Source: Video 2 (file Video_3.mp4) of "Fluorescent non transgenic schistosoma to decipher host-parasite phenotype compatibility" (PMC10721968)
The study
The authors stain miracidia, the free-swimming larvae of the parasitic flatworm Schistosoma mansoni, with fluorescent cell-tracker dyes, test the dyes for toxicity, and use them to follow parasites in the snail host Biomphalaria glabrata.

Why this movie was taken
It films live, unfixed, non-transgenic miracidia with CMAC, a dye that enters cells (blue; excitation 353 nm, emission 466 nm). If it is Video 2, the larvae were labelled, rinsed and placed in Volvic water. Single panel, fluorescence stereo-microscope, one image every 100 ms if Video 2. Dye dose and labelling time are not given for this movie; the study tested 1 to 100 µM. A scale bar is drawn, but its length is not stated.

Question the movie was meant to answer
Can live larvae be seen by their CMAC fluorescence, and how do they behave after exposure to the dye?

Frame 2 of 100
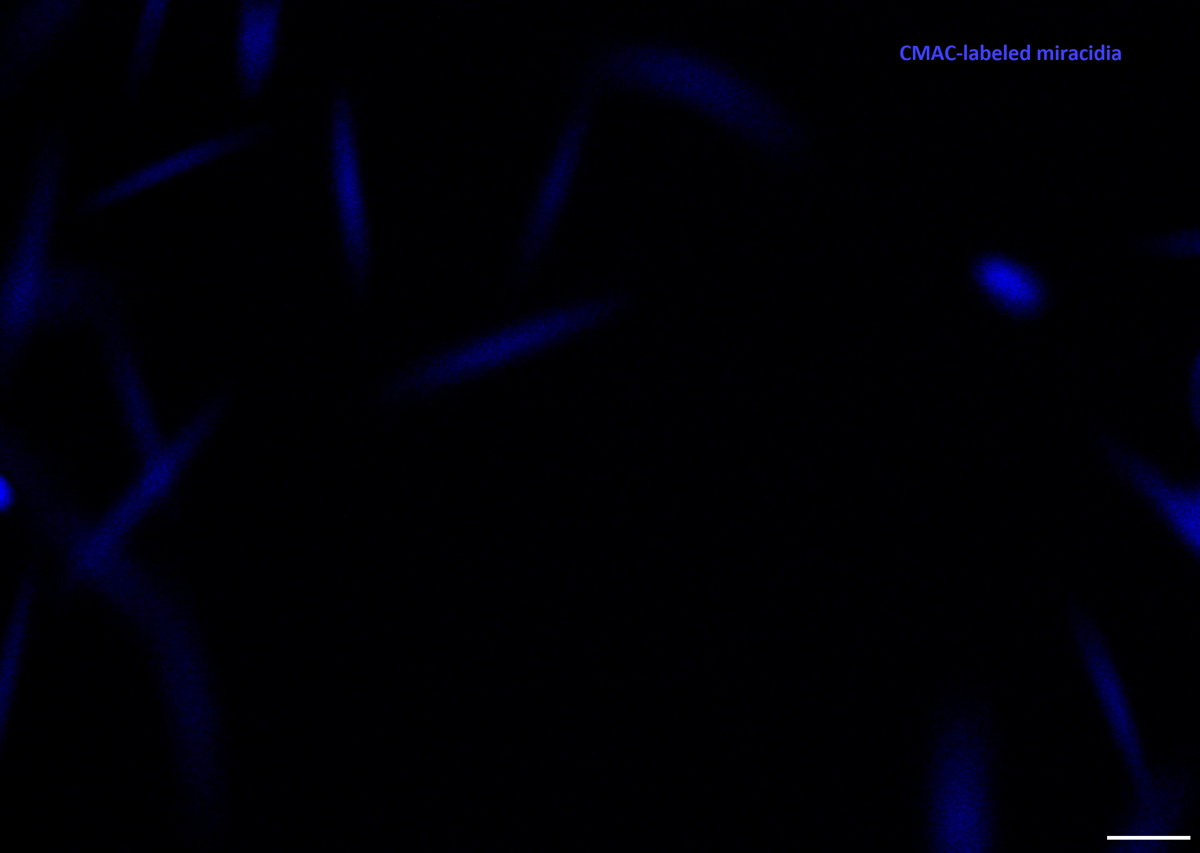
The miracidia are alive and most are swimming fast: each draws a streak several times longer than wide during a single exposure, while one larva appears as a compact oval close to true body shape. That larva is probably slow or paused, or swimming along the viewing axis. Its brightness need not mean more dye, since a moving larva spreads its light along its path. Most streaks are straight, but a few bend into arcs, so some larvae are turning; the broad, faint ones probably lie out of focus at other depths.

A miracidium is a non-feeding larva covered in ciliated epidermal plates, 21 of them in *S. mansoni* (PMC3040701), whose beating drives it forward. Circular and longitudinal body-wall muscles bend it, under a nervous system that makes up over half of its roughly 365 cells (PMC11349301), while stored glycogen fuels a search lasting hours. It carries penetration glands and the germinal cells that produce the next stage inside *Biomphalaria*.

CMAC crosses membranes, and its chloromethyl group reacts with thiols, largely glutathione, trapping the dye in cells. Signal across the oval body, against dark water, fits dye held in tissue and rinsed from the medium, though no internal organs can be resolved. The experiment asks whether such labelling leaves swimming intact. Motility is evident already; normal speed, steering and infectivity are not yet shown.

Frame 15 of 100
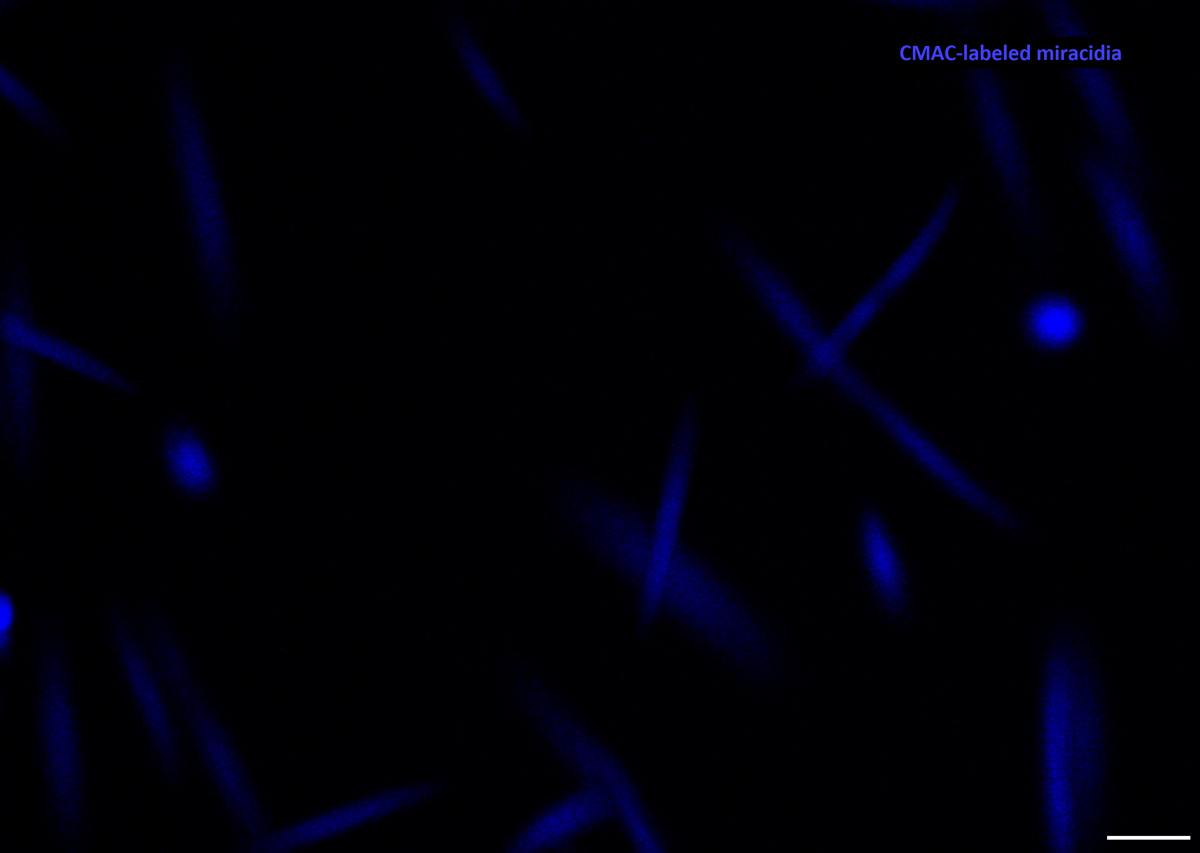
Most miracidia keep swimming fast, so ciliary propulsion persists in these CMAC-loaded larvae. Streaks reach about two to three body lengths per exposure and point in many directions, which gives no sign of a shared current or common heading. Crossing streaks need not be collisions, since the larvae may swim at different depths.

The compact larva behaves differently. It moves a little over one body length while its long axis swings through about 120°, then holds position as its outline goes from oval to round and brightens; it lengthens slightly once before settling round. Its total fluorescence stays about the same, so it has probably contracted or pivoted end-on, and extra dye uptake is not required. It stays sharp, which weakens the earlier idea that it was swimming along the viewing axis.

Two more slow larvae appear on the opposite side. One slips in fully past the left edge with its broad end leading, stretches to about one and a half times its width-to-length starting shape, then curves back until the edge cuts it off. The other travels nearly three body lengths in short advances, turning round whenever it nearly halts and oval as it moves on. Pausing, surface exploration or dye-related impairment could explain such slow individuals; without unstained controls these cannot be separated.

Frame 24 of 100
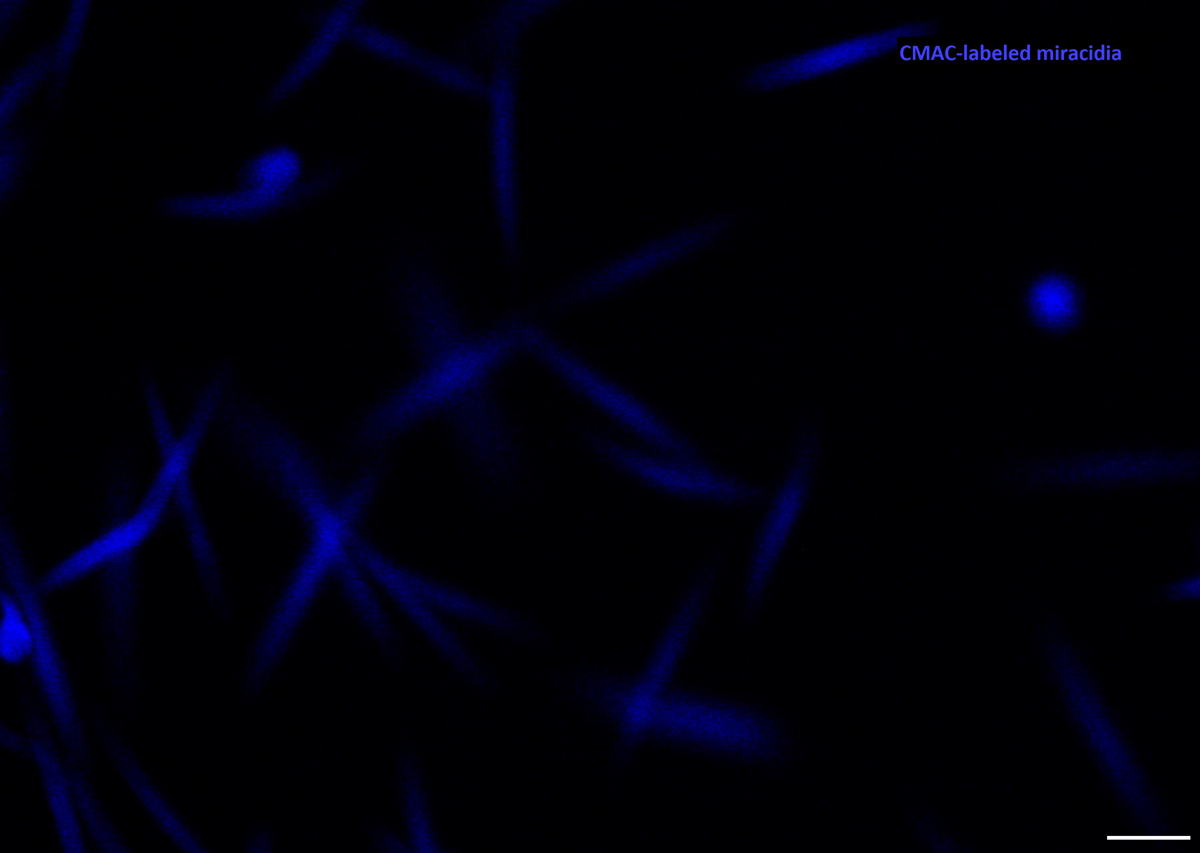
Swimming in these CMAC-loaded miracidia can stop and restart, so slowness is not a fixed state. The slow larva opposite the round one advances, nearly halts with a rounded outline, then appears to move on as an oval, ending several body lengths away. That track, though partly confused by crossing swimmers, weakens persistent dye impairment for this individual. It probably reflects altered ciliary drive or muscular steering.

The other round larva stays round throughout and shifts by only about half its diameter. Sustained contraction, an end-on posture or poor condition remain possible; rounding alone does not show transformation into a sporocyst. A third larva lingers at the field edge, changing from round to tapered while barely moving, so its body is probably flexing or turning.

Fast swimmers still dominate. One streak bends sharply and is brighter along one arm, which fits a larva slowing as it turns, though two overlapping paths could look the same. More tracks now cross the left half, but this brief crowding does not establish attraction.

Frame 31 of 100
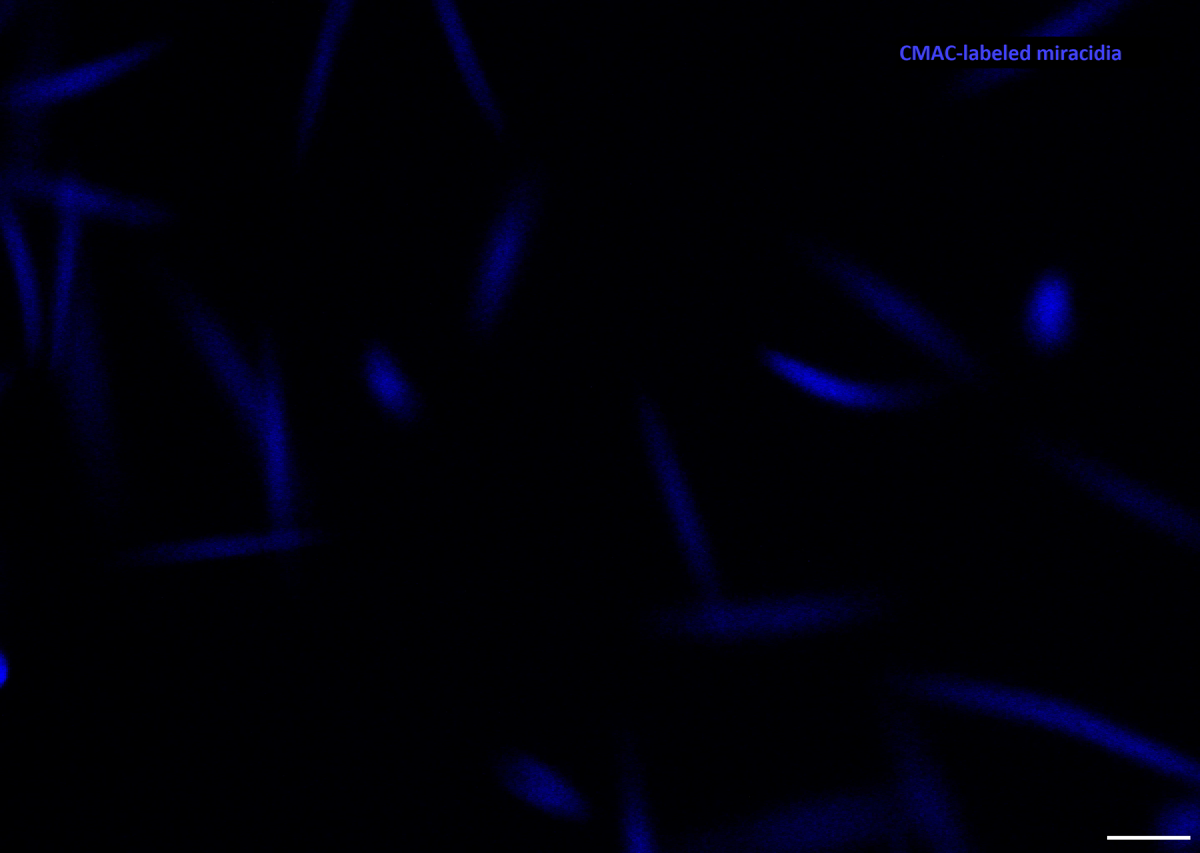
Slow miracidia change posture and resume swimming within this short interval of about 0.7 s. The long-lived round larva lengthens back into an oval and swings its long axis by about 40° while barely advancing. Its rounding was therefore reversible, which argues against fixed contraction or collapse. It grows longer by about a third while becoming narrower, with nearly the same total fluorescence. That favours circular and longitudinal muscles reshaping the body over a simple tilt back from end-on, though blur in depth keeps both open.

On the opposite side, the slow larva that paused earlier halts again as a round body for about three frames, then leaves as an oval moving about one body length per frame. This individual therefore alternates round halts with oval advances. Its cilia may be partly arrested at each halt, or it may turn to point along the viewing axis, which would also make it look round and still.

Near mid-field, a bright larva seems to curve onto a new heading while covering only a short arc, as expected if turning costs speed. The earlier crowding has thinned as swimmers dispersed, giving no support for attraction. The edge larva is slipping from view, so its condition stays unknown.

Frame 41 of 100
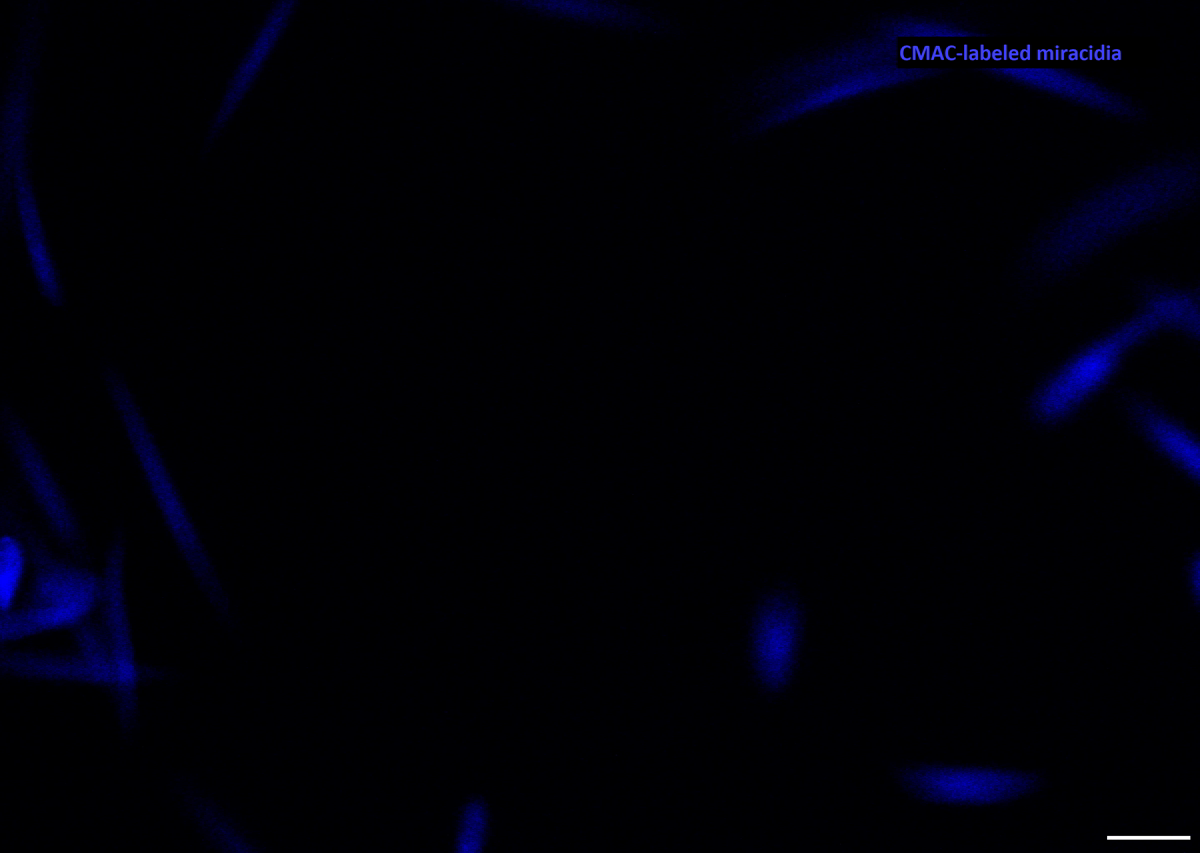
Slow CMAC-loaded miracidia continue to travel under control, so reduced speed here does not mean paralysis. One broad, slow oval crosses toward the left edge on a straight path at a steady 0.7 or so body lengths per frame, while another enters from the bottom, climbs into the field and swings toward its direction of travel, speeding up as it goes. Steady progress in different directions fits weak or partly arrested ciliary beating better than shared drift, although depth still hides part of the speed.

The long-lived larva lengthens further and tilts through about 45° while moving about one body length, extending its recovery from the rounded posture. The edge larva did not leave, as I suggested earlier: it creeps along the border by more than a body length and tapers, though its cut-off body leaves its condition unclear.

Several paths now cross near it while mid-field empties. Chance encounters explain this; neither contact nor attraction is shown. Fast swimmers persist, and some arc smoothly near the top, indicating sustained turning.

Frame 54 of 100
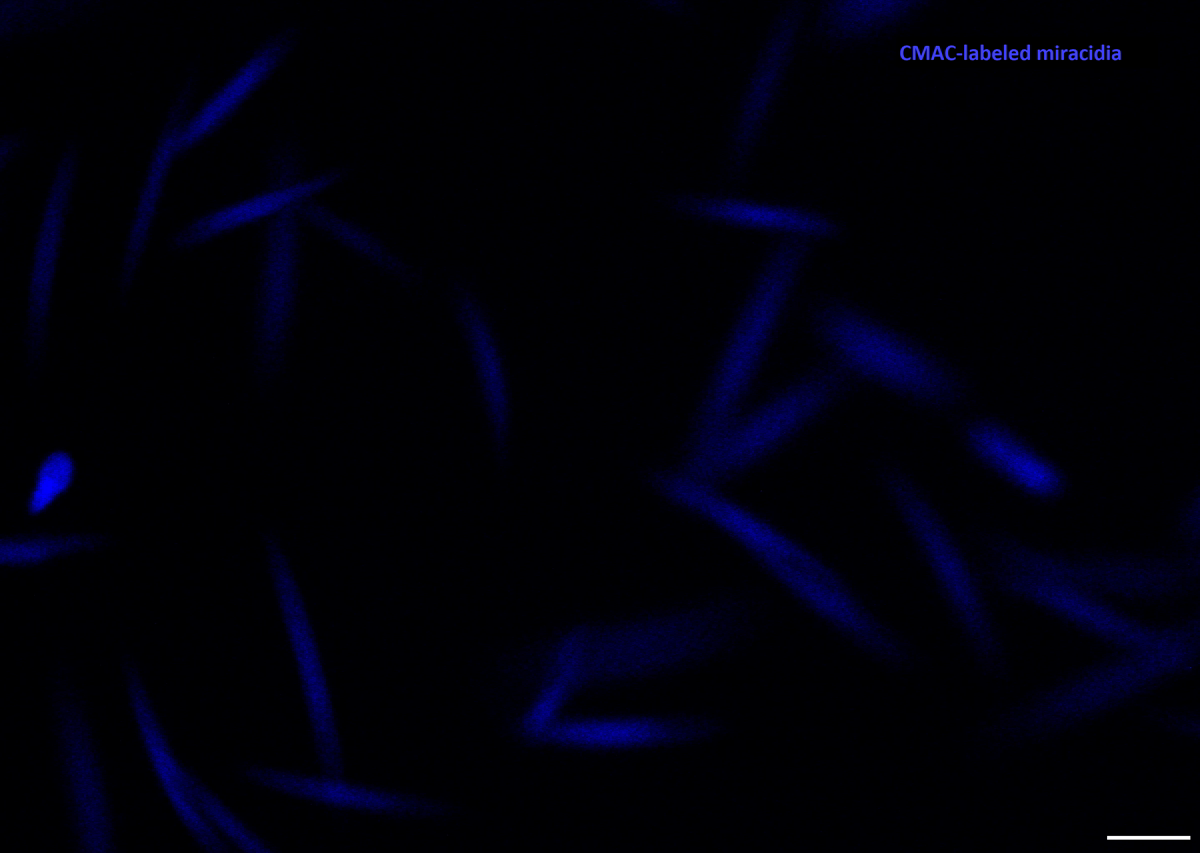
The slowest CMAC-loaded miracidia here still move their bodies, but turning and advancing vary separately. The larva near the left edge creeps fully back into view, settling its earlier uncertainty in part: it is intact and motile, though far slower than its neighbours. It changes from rounded to pear-shaped, so body-wall muscles are probably reshaping it. Its blunt end leads, matching the broad front and tapered rear usual for miracidia.

On the opposite side, the long-lived larva turns steadily in one direction through roughly 80°, about 6° per frame, as it travels about one and a half body lengths along a tight curve. Uneven ciliary drive or a held muscular bend could make it circle. Two other ovals cross the field on similar curved paths at about 0.7 body lengths per frame; the differently moving neighbours argue against a shared current carrying all of them. The one that entered from the bottom weaves: its heading swings some 20° to either side about every six or seven frames, its body axis swinging with it, while its pace hardly changes. It is probably following a helical path seen from the side.

Fast swimmers refill mid-field, so its earlier emptiness was transient. Several streaks meet in V-shapes, which may be crossings rather than sharp turns.

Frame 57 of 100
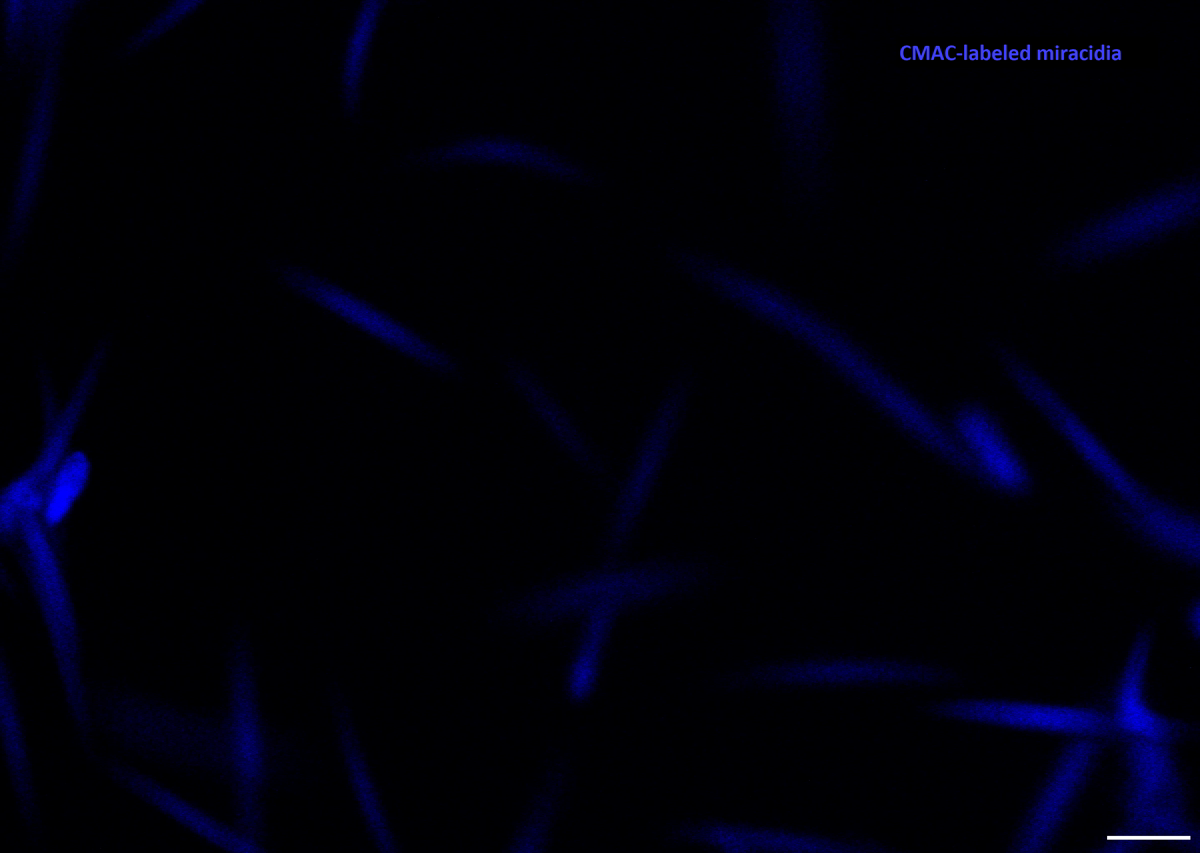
The CMAC-loaded miracidia keep dividing into fast cruisers and a few that nearly hold station while changing posture. The larva beside the left edge barely advances, but its pear-shaped body fills out and lengthens into an oval, probably as body-wall muscles redistribute its volume. Because the taper was transient, my earlier reading of its front and rear from that shape is less secure.

Opposite it, the pivoting larva shifts only a fraction of a body length and swings about another 15–20° in the same direction, so it keeps turning at about the earlier rate of 6° per frame. Swimmers pass alongside and across it without visibly displacing it, probably at other depths. Another slow larva, long and slender, creeps in the lower middle and tilts slightly, with weak or uneven ciliary drive a likely cause.

Near the right edge, a bright larva probably hooks onto a new heading: its path forms a continuous bend, better evidence for a real turn than the earlier V-shapes. The bright meeting point of paths beside the left larva remains ambiguous, since overlap would also add fluorescence.

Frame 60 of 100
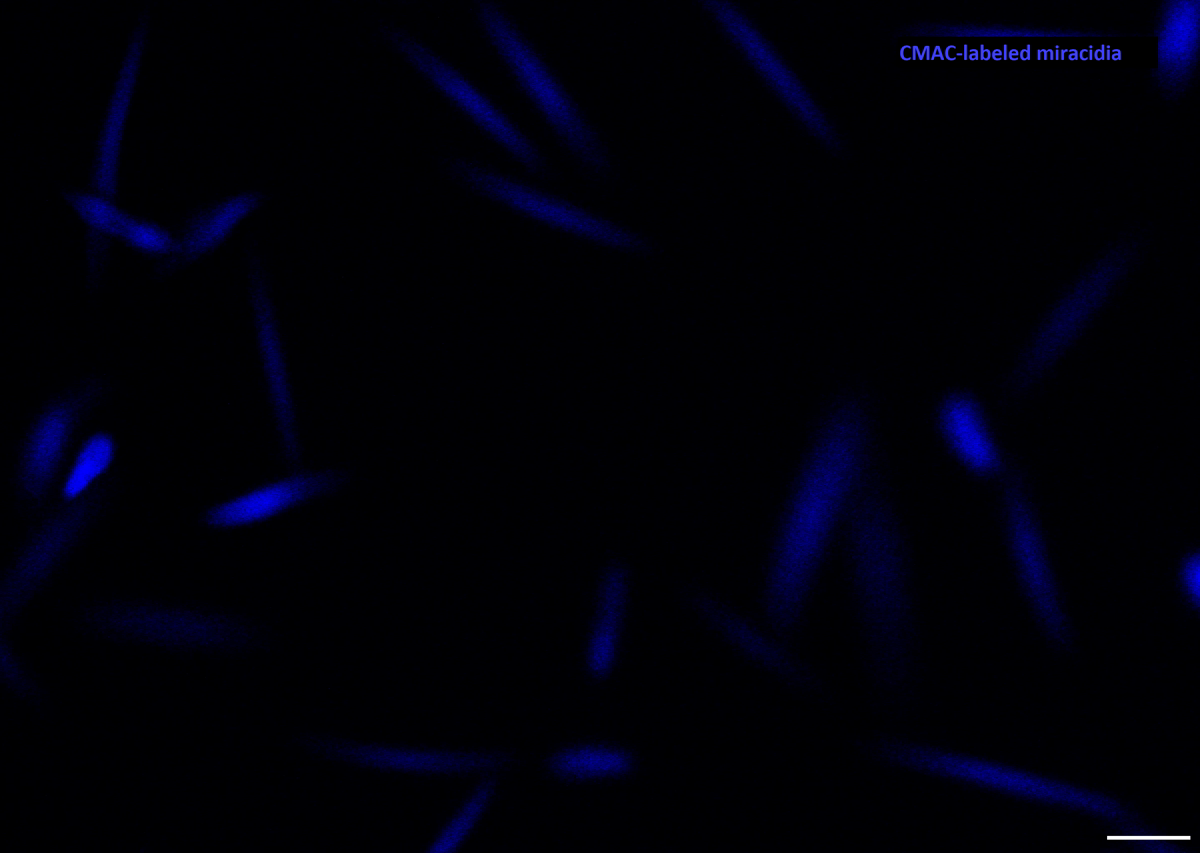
Slow and faster swimming grade into one another in these CMAC-loaded miracidia. In the lower middle, one larva, if tracked correctly, curves onto a new heading while its streak shortens almost to body length, as expected when cilia beat less strongly through a turn.

The larva beside the left edge becomes pear-shaped again and creeps forward with its broad end leading. Because the same polarity returns, my recent doubt about front and rear weakens; body-wall muscles are probably reshaping it repeatedly. The opposite pivoting larva slides about a third of a body length with only slight rotation, so its turning has nearly stopped.

The bright knot beside the left larva disperses, and one larva probably leaves it at roughly a body length per frame. That favours brief overlap over attachment or clumping. Near the upper left, a V comes from two streaks separate one frame earlier, so it probably marks two larvae rather than one sharp turn.

